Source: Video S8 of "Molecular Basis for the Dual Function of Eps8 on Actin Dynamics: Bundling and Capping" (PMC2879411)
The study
The authors ask how different parts of the C-terminal actin-binding region of Eps8 (residues 648–821, five predicted helices, H1 to H5) act on actin, using purified proteins, electron microscopy, cells and worms.

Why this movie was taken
It is one of a set of cell-free bead assays that differ only in the capping protein or Eps8 fragment added. Polystyrene beads 2 µm across, coated with N-WASP, sit in a reconstituted medium of F-actin, ADF, profilin and Arp2/3 complex. Here the H2–H5 fragment of Eps8 was added (10 µM in the matching figure). Single panel, phase contrast, 20× objective, no fluorescent marker. Beads were incubated at least 30 min before recording. The caption says the movie covers 20 min; the methods give one image per 30 s, but the file has only 13 frames, some repeated, so the frame interval is uncertain. No clock or scale bar is printed.

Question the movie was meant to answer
What do the beads and the material around them do over time when H2–H5 is added?

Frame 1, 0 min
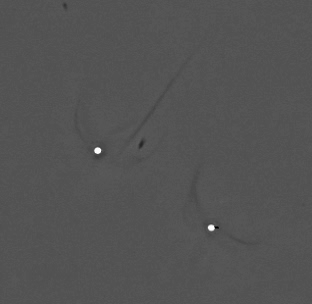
This is a cell-free version of actin-based propulsion. On each bead, N-WASP activates Arp2/3 complex, which branches new filaments from existing ones at the bead surface. Profilin feeds actin monomers to growing barbed ends, while ADF speeds disassembly at pointed ends and replenishes the monomer pool. In related assays, a barbed-end capper keeps growth focused at the bead; the branched shell then breaks symmetry and becomes a comet tail that pushes the bead. Here, H2–H5 is the only candidate capper, so the movie tests whether this part of Eps8 can support propulsion or leaves actin organised differently.

After at least 30 min of incubation, the actin has already assembled, but neither bead has a dense, compact comet tail. Each bead has a faint dark surround, perhaps a loose actin network, though the bead's optical halo could contribute. Thin, curved strands lie beside both beads, on opposite sides of the lower one, where the upper strand forks toward the bead; a long straight strand passes near the upper bead without clearly joining it. Their length, many bead diameters, suggests bundled filaments. H2–H5 could crosslink them, but the same study's assay without any capping protein (Video S1) also shows long bundles around its bead, and Mg2+ alone can bundle filaments in such buffers (PMC3281059). One frame cannot show whether the beads move or the strands grow.

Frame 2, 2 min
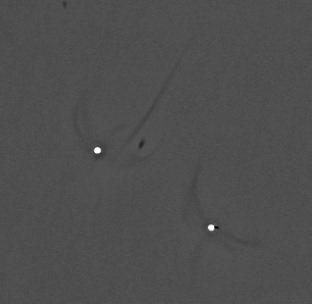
The beads are not being propelled, while the actin strands around them flex. Both beads stay in place to within a tenth of their diameter. In the companion assays that do propel, a bead covers roughly 0.8 diameter in this time with the complete Eps8 actin-binding region or with H1–H2, and about 3 with gelsolin, so N-WASP–Arp2/3 assembly here is not producing net thrust.

The long strand near the upper bead keeps its lower end almost fixed, but its far part swings toward the upper bead's side by roughly one bead diameter and bends slightly. Such coherent bending over many bead diameters fits a semiflexible bundle, probably held at one end and moved by thermal motion or weak flow; it does not show what holds the filaments together.

The curved strands beside the lower bead can now be followed closer to its surface, a faint strand appears below that bead, and an arc near the upper bead is clearer. Strands drifting into focus could explain all three, so growth is not established. The lack of bead movement does not rule out old tails from beads that have stalled.

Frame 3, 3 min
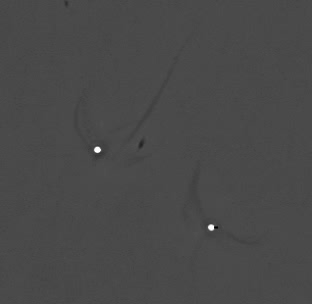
The actin around the beads keeps flexing without generating thrust: both beads stay within a small fraction of their diameter. The long strand's lower end remains nearly fixed, and its far part shifts roughly another half bead diameter the same way, with a gentle double bend. That fits a semiflexible bundle moved by thermal bending or slow flow.

The short arc between the upper bead and the long strand looks straighter, and the one below it shorter and flatter, but fine detail is lost to image compression here, so neither change can be read as disassembly.

The lower bead remains a point from which several strands diverge: a forked one above, one on the opposite side whose tip curls up slightly, and the very faint one below already present at 2 min. This weakens the old-tail idea, since a single comet tail would trail from one side. Filaments nucleated through N-WASP and Arp2/3 may have elongated outward in several directions, as expected when barbed ends are not efficiently capped, and then bundled. Whether H2–H5 does the bundling is not shown, and attachment and growth are not resolved.

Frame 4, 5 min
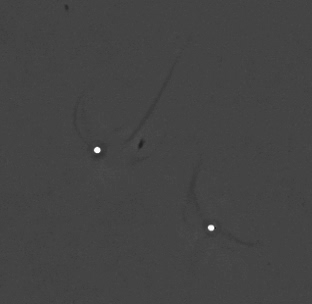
The system is close to mechanically static over this interval: N-WASP–Arp2/3 assembly still gives no detectable propulsion, with both beads in place, and the long bundle has almost stopped swinging. Its middle lies about a tenth of a bead diameter from its 3 min position. The sideways drift seen earlier therefore did not continue as it would in a steady flow. An elastic bundle that bent and then settled, perhaps held at one end, fits better.

No strand clearly lengthens. The long strand's far end fades slightly closer in, the small arc beside the upper bead shrinks to a trace, and the strand below the lower bead is almost lost. Contrast drops for the thinnest strands generally, so tilting, defocus or image compression is as likely as ADF-driven disassembly.

Above the lower bead, the strand still splits into two thinner arms toward the bead, as it has since the start. This would fit filaments from different parts of the bead surface zippered together further out, by H2–H5 or by buffer Mg2+, although overlapping strands could look the same. With the strand below so faint, the multi-strand argument against old tails rests on less evidence here.

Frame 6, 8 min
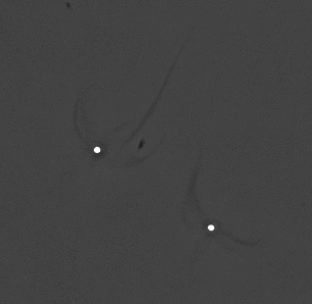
The actin bundles persist while N-WASP–Arp2/3 assembly still produces no net thrust: neither bead has moved detectably, and the long bundle's middle lies almost where it did at 5 min.

Several strands that had faded come back in nearly the same places, including the small arc between the upper bead and the long bundle, the arc below it, and a trace under the lower bead. The long bundle's far end can also be followed further out again. This favours tilting, defocus or changing image quality over ADF-driven disassembly as the cause of the earlier fading, and it means the apparent lengthening cannot be taken as growth.

A fainter strand now shows more clearly beside the curved one at the upper bead, and the lower bead again has strands on several sides. That restores some support for multiple bundles radiating from a bead rather than a single old tail. Something holds the filaments together for minutes: H2–H5 crosslinks could, but bundles also persist in the same study's assay without any capping protein, so H2–H5 need not be responsible. Filament turnover inside a bundle of constant shape would be invisible here.

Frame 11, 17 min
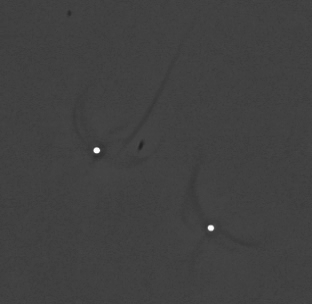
The actin bundles hold their arrangement and N-WASP–Arp2/3 assembly still yields no propulsion: over this longest interval, about 9 min, both beads move less than a tenth of their diameter. With the complete Eps8 region or H1–H2, companion beads cover nearly four diameters in that time, so a merely slow motor is now unlikely. The medium is not a solid gel everywhere, since a loose particle far from the beads wanders almost three bead diameters and back.

Links between bundles and beads are easier to follow. The lower bead has a forked bundle above, a curved one on the opposite side reaching almost to its surface, and a faint one below. The upper bead has a pair of curved strands, and the arc beneath it extends toward the bead. This strengthens the case for several bundles radiating from the lower bead over one stalled comet tail. Strands look softer, so a focus change may explain the added continuity rather than growth.

The long bundle steps a quarter of a bead diameter or so further toward the upper bead's side early in the interval, then holds. Uncapped growth spreading in many directions without a focused push would explain the pattern, which resembles the assay without any capping protein, but growth is not resolved here.

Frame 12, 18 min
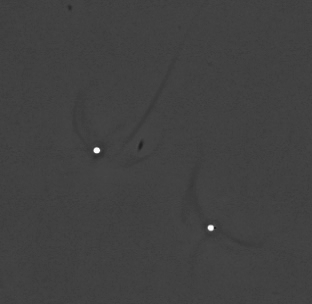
The bundles keep their layout and the beads again do not move, so N-WASP–Arp2/3 assembly still gives no net thrust. The loose particle far from the beads shifts by nearly a bead diameter, again showing mobile fluid around the structures. The beads may be held by their surrounding actin or by the glass, and a pull balanced between bundles cannot be excluded.

The long bundle does not measurably change shape: on average its position agrees with that at 17 min to within about a tenth of a bead diameter, so the settled bend is stable over this interval. Above the lower bead, the fork looks blurrier, but the space between its arms is no denser than before within noise, so nothing has filled it.

The arc beneath the upper bead sharpens along its outer part but remains uncertain close to the bead, so a link to the surface is not established. The persistence of the bundles shows that they are stable on this timescale; whether H2–H5, other bundling conditions in the buffer, or both keep them so is unresolved, as are growth and turnover.

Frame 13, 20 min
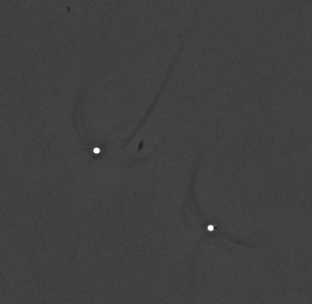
The actin bundles persist around stationary beads, so N-WASP–Arp2/3 assembly gives no visible propulsion through the end of the movie. The long bundle shifts back away from the upper bead by only about a tenth of a bead diameter along its length, including its near part, so this is not a clear reversal of bending. It fits small passive fluctuation, without steady flow or directed growth.

Above the lower bead, the fork's two arms remain distinct. The paired strands at the upper bead are also distinct and the small arc beside it is clearer, while the arc beneath still cannot be traced securely to the bead.

Over the whole record, actin persists as several long bundles around the beads instead of a single pushing tail. That matches the same study's assay without any capping protein, where a bead also sits among many long bundles, and differs from the single tails and steady travel with the complete Eps8 region or H1–H2. The simplest reading is that H2–H5 does not cap enough barbed ends to focus growth at the bead. It may still bind and crosslink filaments, but the bundles do not prove it, since they form without it. This movie cannot show capping, turnover or how the bundles formed before recording.

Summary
In this assay, bead-bound N-WASP activates Arp2/3 complex to branch new filaments, while profilin and ADF maintain monomer supply and turnover. In related assays, barbed-end capping confines growth to the bead and lets a compact tail push it. Here H2–H5 was added, and actin had already assembled by 0 min into long, thin, often curved strands, probably bundles. They persisted to 20 min around both beads, with a forked bundle and others spreading from the lower one. Neither bead was propelled: they shifted about 0.17 and 0.11 of a diameter in 20 min, mostly in one direction shared by a nearby stuck particle, so drift explains most of it. A loose particle meanwhile wandered up to almost three bead diameters, so the medium was not solid everywhere.

The long bundle near the upper bead swung by more than a bead diameter at its far part between 0 and 3 min, stepped a little further between about 8 and 10 min, and otherwise changed by only small fractions of a diameter. That suggests an early mechanical readjustment, then passive bending. Thin strands faded and returned between 3 and 8 min, partly with image quality, so neither growth nor disassembly is established.

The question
With H2–H5 present, beads stay put and are surrounded by several long, persistent bundles rather than one pushing comet tail. The movie answers clearly for motion. In companion 20 min movies, beads travel about 8 diameters with the complete Eps8 region or H1–H2 and about 30 with gelsolin. The material resembles the assay without any capping protein, whose bead also stalls among many long bundles. H2–H5 therefore behaves here like absent capping, and that its bundles are made by H2–H5 is unproven: they form without it, and Mg2+ bundles actin in similar buffers (PMC3281059). Strands on several sides of the lower bead support radiating bundles; attachment at the upper bead is less secure. The movie shows only two beads and misses the assembly phase.

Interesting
1. The bundle above the lower bead stays forked toward the bead from 0 to 20 min. Separate filament groups may have zippered together away from the surface. Confidence is high that the fork persists, low for zippering, since strands could overlap. Labelled actin imaged in three dimensions from bead addition would test it.

2. Several bundles stay curved for 20 min. Thermal bending should fluctuate, so steady curvature may reflect crosslinks locking in a bend, or growth against held ends. The assay without capping protein also has curved and looped bundles, so H2–H5 crosslinks are not required. Confidence is moderate that curvature persists, low on cause. Laser-cutting a bundle would show whether it straightens; varying H2–H5 and Mg2+ would separate the two sources of bundling.

3. The long bundle has a steady near end, yet no clear link to the upper bead. It might have detached, formed in solution, or stuck to the glass. Confidence is low because faint connections could be out of focus. Bead-free and uncoated-bead controls on passivated glass, with optical-trap pulling on the bead, would separate these.

